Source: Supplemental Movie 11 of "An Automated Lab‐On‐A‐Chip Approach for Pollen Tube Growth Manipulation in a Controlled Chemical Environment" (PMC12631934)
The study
The authors grow single lily (Lilium longiflorum) pollen tubes in a microfluidic chip where parallel laminar streams of growth medium differ in calcium. Software tracks the tube tip and the boundaries (interfaces) between streams and adjusts pump flow rates, at constant total flow, aiming to keep one interface at the tip.

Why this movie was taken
It is an example of the automated experiment at the highest calcium used. Middle streams carry 130 µM calcium (the optimal medium), side streams 20 mM. Fluorescence microscopy, shown in grey: the tube is stained with Calcium Green-1 AM (intracellular calcium indicator, used here to detect the tube); Fluo-3 in the medium makes the side streams distinguishable. Overlays: white box, the tracking region around the tip; short black line in it, presumably the detected tube axis; white dots, detected interface points. A frame counter and FPS are printed, but no clock. The movie opens with a text card and is sped up 50 times; images were taken every 3–5 s. The main channel is 400 µm wide.

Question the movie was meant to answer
How does the tube grow when its tip meets the interface between the two media, and how well does the system track tip and interfaces?

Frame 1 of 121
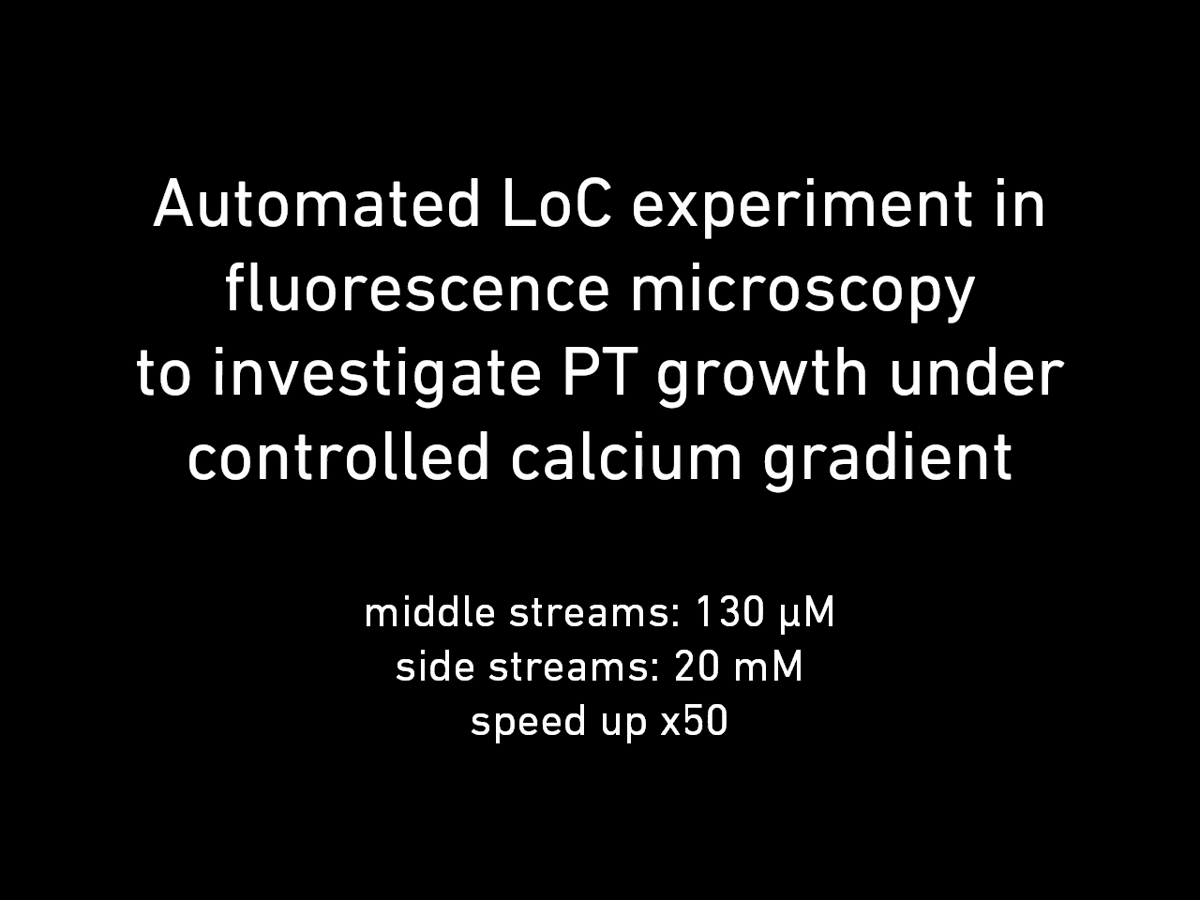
The system is a single lily pollen tube, one cell that in the plant carries sperm through the pistil to the ovule. From other work, it elongates only at its apex: actin-driven transport delivers vesicles of pectin and membrane to the tip, where turgor stretches the soft new wall. Calcium acts on both sides of the membrane there. Entry through channels sustains a tip-high cytosolic gradient that helps regulate secretion and actin, while calcium in the wall cross-links de-esterified pectin and stiffens it. Too little external calcium weakens the wall or starves the gradient; too much can rigidify the wall or disturb that gradient, slowing growth.

The experiment sets optimal medium, 130 µM calcium, beside side streams at 20 mM, about 150 times higher. Laminar streams mix only by diffusion, so a tip at their interface should meet a steep difference across its width. It might turn, slow, stop, burst or grow on unaffected. Calcium Green-1 will mainly locate the tube, and Fluo-3 the side streams, so brightness should not be read simply as cytosolic calcium.

This frame is only the title card confirming those concentrations; no cell or interface is visible, so the tube's starting state is still unknown.

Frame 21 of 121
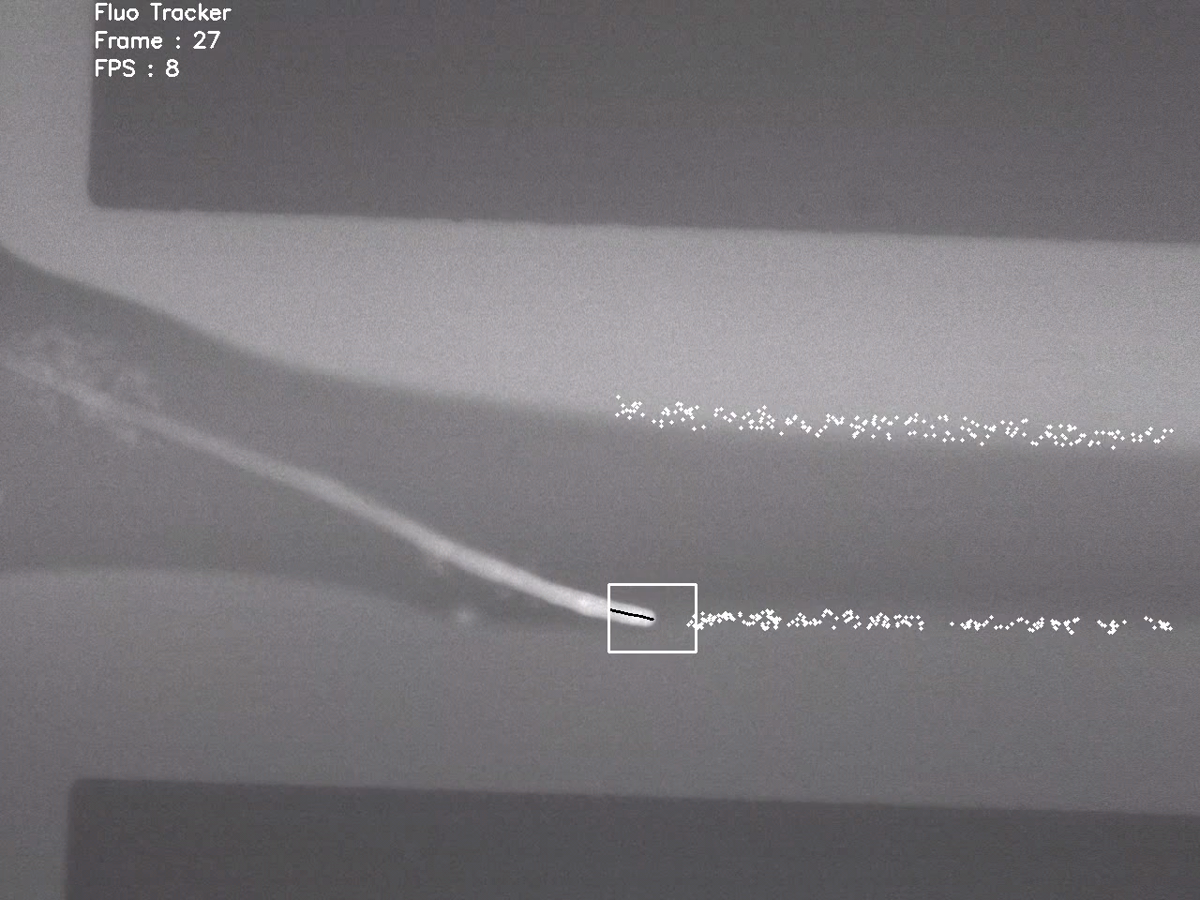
The tube has come to the boundary between the two media as an intact, tapered-free cylinder with a rounded apex. Its shank lies obliquely across the 130 µM stream, while the tip sits at the edge of one 20 mM stream, level with the interface points just ahead. One flank of the growing dome therefore probably faces much more calcium than the other. Because calcium diffuses faster than the larger Fluo-3, its gradient is likely broader than the dye edge.

The last stretch of tube bends to run more nearly along the interface. Since the wall behind the apex no longer expands, this curve records past growth direction. It could reflect slower expansion on the low-calcium flank or altered secretion, but flow or wandering growth could also produce it, and the turn was not seen happening.

Calcium Green-1 is brighter toward the apex, perhaps because of denser cytoplasm or better focus. With only the title card before this, growth rate remains unknown.

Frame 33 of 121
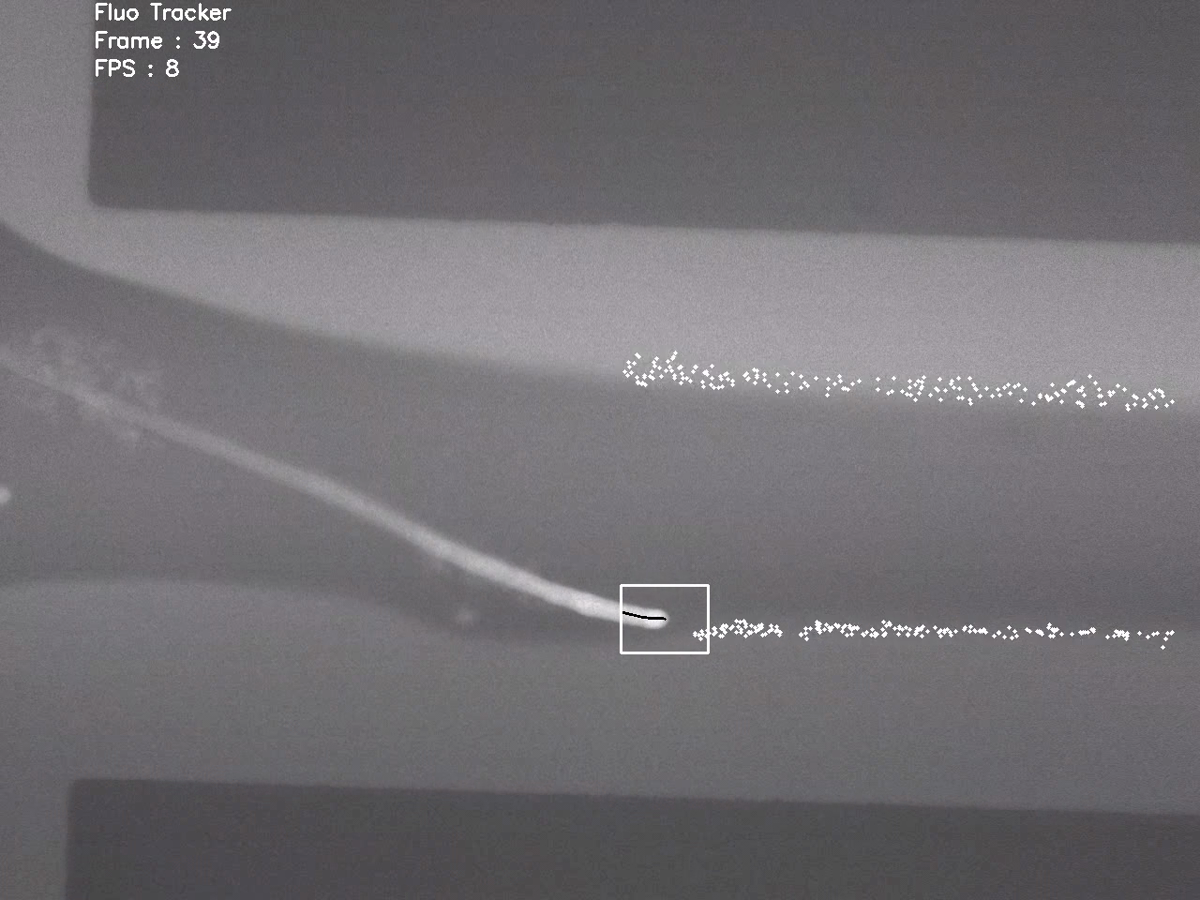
The tube is alive and growing at the edge of the 20 mM stream: its apex has advanced by about half to two thirds of a tube width while the shank stays in place, so it extended rather than being dragged. From the channel width and 3–5 s per image, that is roughly 8–9 µm, or very roughly 8–14 µm/min. Vesicle delivery and wall yielding therefore probably continue, without visible swelling or bursting.

The new wall lies almost parallel to the interface, flattening the curve behind the apex. This adds weak support for a turn along the boundary, although flow or normal wandering could still explain it.

Meanwhile the optimal stream widened, pushing the nearby interface about half a tube width away from the tip. The dome now lies slightly on the low-calcium side, though diffused calcium may still reach it. Continued growth here is thus not evidence that the tube tolerates the full 20 mM.

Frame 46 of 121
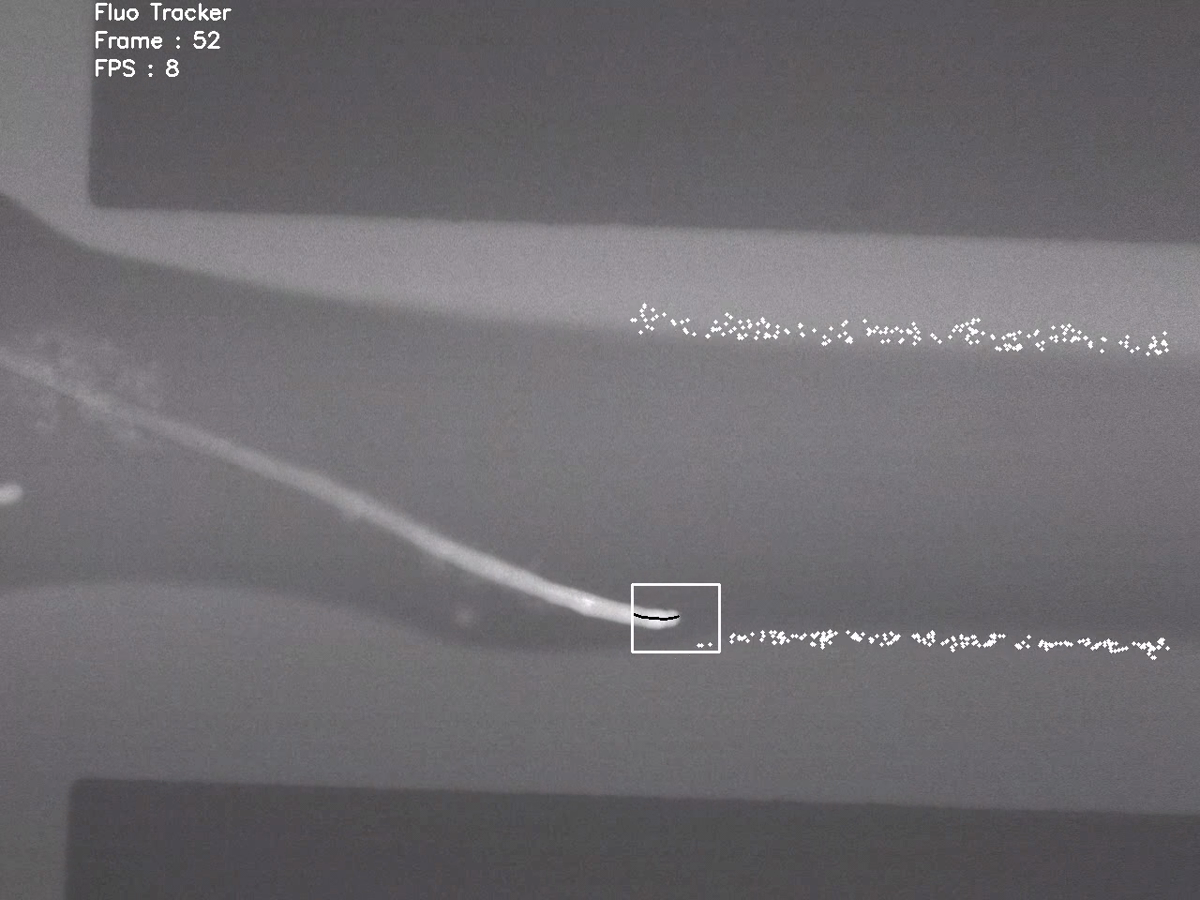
The pollen tube keeps elongating, and its newest wall completes the curve: the apex has stopped heading toward the 20 mM stream and now points along the boundary or very slightly away from it. The tip advanced another 8-9 µm or so, about the same pace as before (very roughly 8-13 µm/min), while the older shank held its place and the dome kept its width. Secretion and wall yielding are therefore probably still balanced, with no sign of stalling or swelling.

The tip's surroundings changed more. The 130 µM stream widened on both sides, and the nearby interface retreated from about half to slightly over one tube width from the dome, so flow control is not holding it at the tip. The turn thus continued while calcium exposure was probably falling. A delayed response or a broad diffused calcium gradient could explain that, but so could flow or wandering growth. Continued growth here still does not test tolerance of 20 mM.

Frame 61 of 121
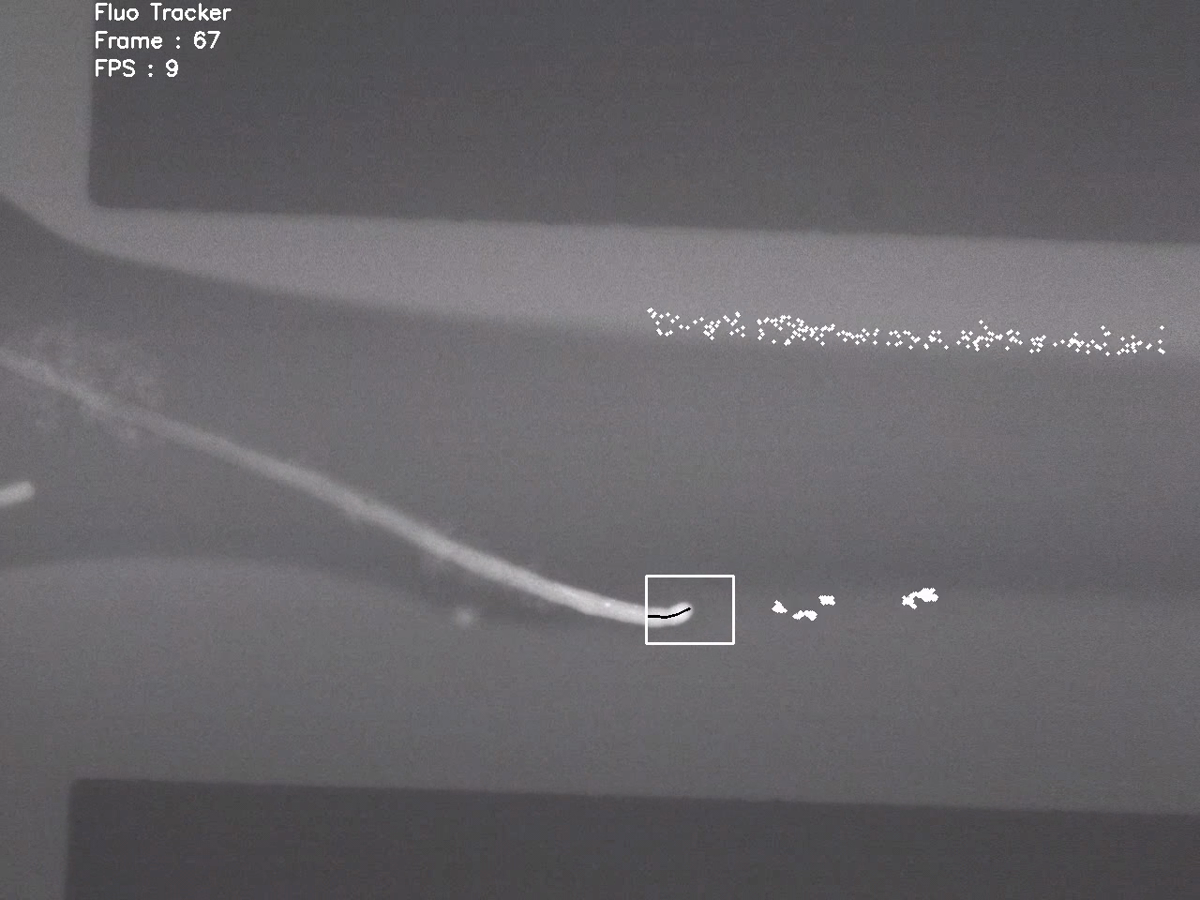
The pollen tube has now turned away from the 20 mM stream: the wall built over this interval curls toward the 130 µM side, while the older shank keeps its path. The tip added roughly 10 µm, about the earlier pace. A second tube, upstream in the optimal medium, lengthened by a similar amount, so the turning cell shows no obvious slowing.

The flank facing high calcium must have expanded faster to bend the dome this way. Simple pectin stiffening on that flank would bend it the opposite way, so the secretion site has probably shifted, perhaps through altered calcium entry or actin. In Arabidopsis tubes, exocytosis and its ROP1 signal move to the new growth site before a turn (PMC5698331). Wandering growth remains possible.

The turn began while the interface still lay on the tip's 20 mM side. Only later did the interface return, and over the last three images the 130 µM stream was pinched from both sides. The boundary surged past the dome by about 20 µm, over one tube width, then began falling back. For roughly 9-15 s the whole apex thus probably sat in the 20 mM stream without swelling or bursting. This surge came too late to have started the turn.

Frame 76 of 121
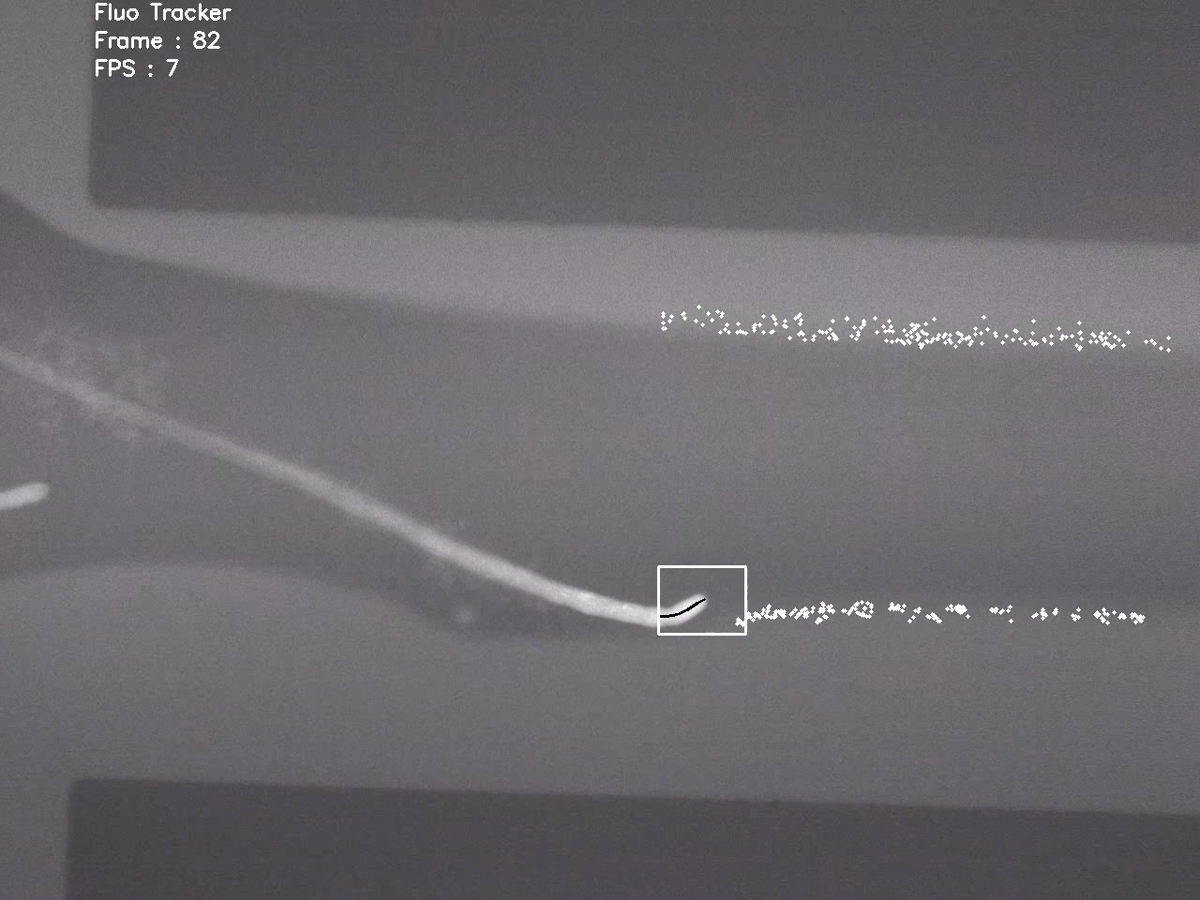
The pollen tube is now growing away from the 20 mM stream into the 130 µM medium: its newest wall curls more steeply, to roughly 30-40° from the channel axis. The tip added about 11-13 µm, at least matching its earlier pace, and the upstream tube grew about 10 µm. Sustained growth without swelling suggests that secretion and wall yielding remain balanced while the growth site is redirected, and that seconds of contact with the 20 mM stream did not visibly check them. The flank facing high calcium still expands faster, which again argues against simple pectin stiffening there. A shift in secretion, perhaps through calcium entry and actin, fits better. Downstream drag should align the tip with the channel, so its increasingly crosswise growth also weakens flow as the explanation; spontaneous wandering remains possible.

The interface fell back level with the dome within an image, then flickered past it again, by up to 7-10 µm at frame 67. It next retreated to more than one tube width and partly returned, leaving the dome about half a tube width or slightly more inside the low-calcium side. Net separation came from both tip growth and stream movement.

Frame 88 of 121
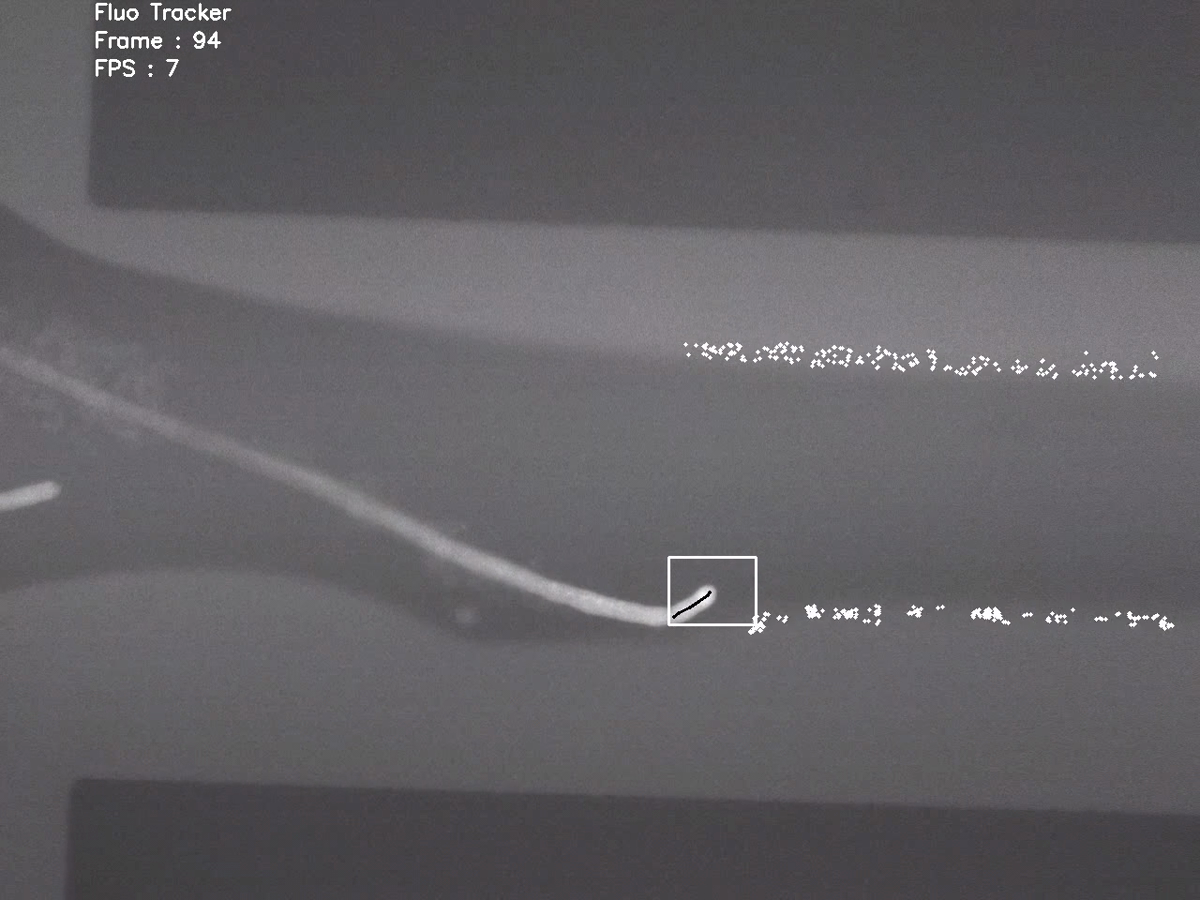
The pollen tube is extending further into the 130 µM stream and is still turning. The newest wall has steepened by roughly 5-10° since the last view, to about 40° from the channel axis, while the bend behind it stays nearly put. The flank facing high calcium therefore still expands somewhat faster, perhaps a little less unevenly than during the first curl away, as expected if the secretion site is drifting gradually rather than jumping to a new place. The tip gained roughly 10 µm, about its usual pace, without swelling; the upstream tube grew about 8 µm.

The nearby interface swung repeatedly, between about half and one and a half tube widths from the dome, with little net shift, so tip growth probably caused most of the added separation, now about one tube width. Calcium exposure has probably fallen on average, yet the turn goes on; a lasting shift of the growth site, a gradient reaching beyond the dye edge or a wandering turn could each explain that.

The opposite 20 mM stream widened by about 15 µm toward the tube but remains far from the tip. Flow control is thus not holding the nearby interface at the tip, leaving tolerance of sustained 20 mM untested.

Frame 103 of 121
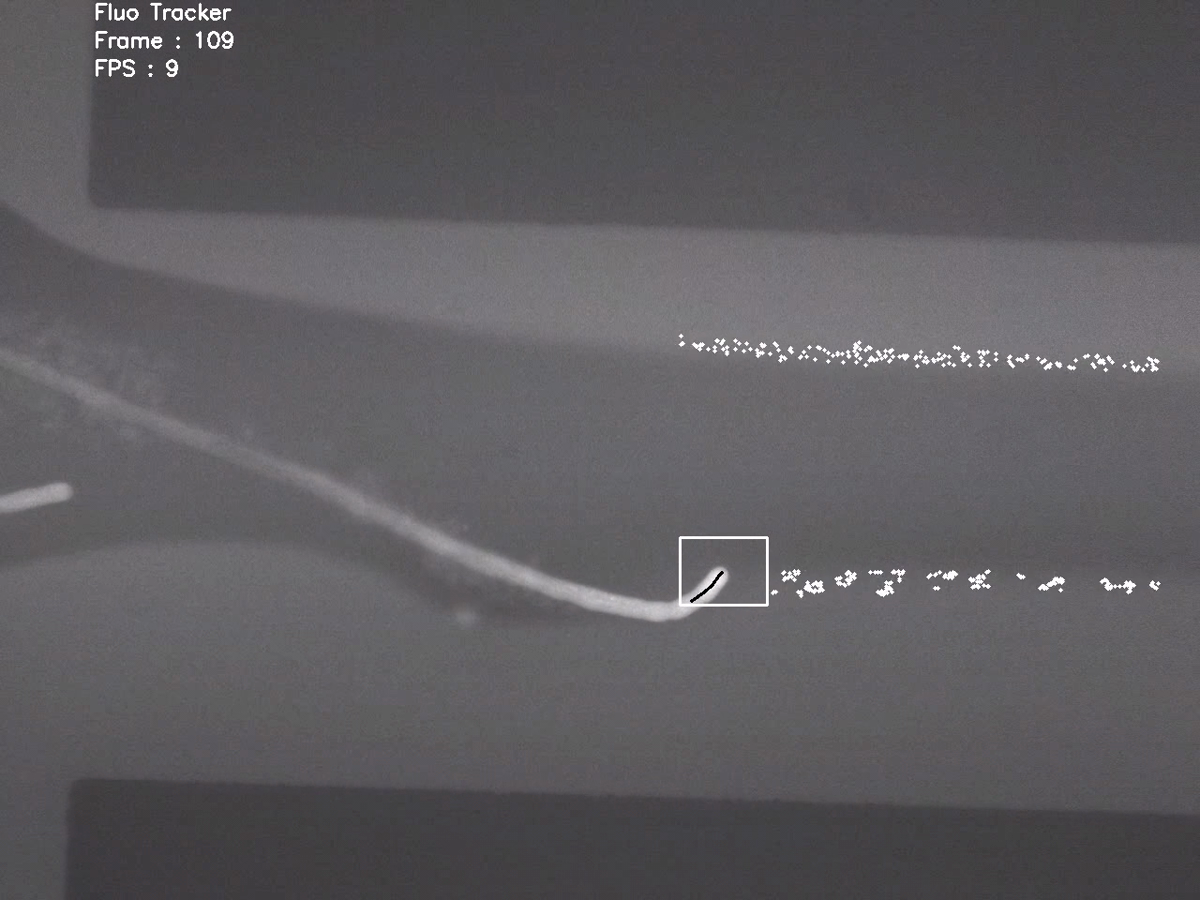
The pollen tube is still turning away from the 20 mM stream: its newest wall has steepened to roughly 50° from the channel axis. The flank facing high calcium must therefore still expand faster, keeping a sustained shift in secretion more plausible than local pectin stiffening. The bend itself has lifted by about 4 µm, mostly within a few images as the interface swept toward it, perhaps because the narrowing stream pushed this flexible stretch sideways; that tilted the tube by only a degree or two, so it does not account for the turn. Allowing for the lift, the tip grew about 12-13 µm, near its usual pace over this slightly longer interval, without swelling. The upstream tube grew about 9 µm.

The 130 µM stream narrowed by about 20 µm, and the nearby interface advanced faster than the tip, closing the gap from about one tube width to half or less. The correction was uneven but now favours tracking. The dome's calcium exposure has probably risen again, while the outer flank of the older bend now borders medium as bright with Fluo-3 as the 20 mM stream. That mature wall no longer elongates, so its survival says little about how the growing tip tolerates 20 mM.

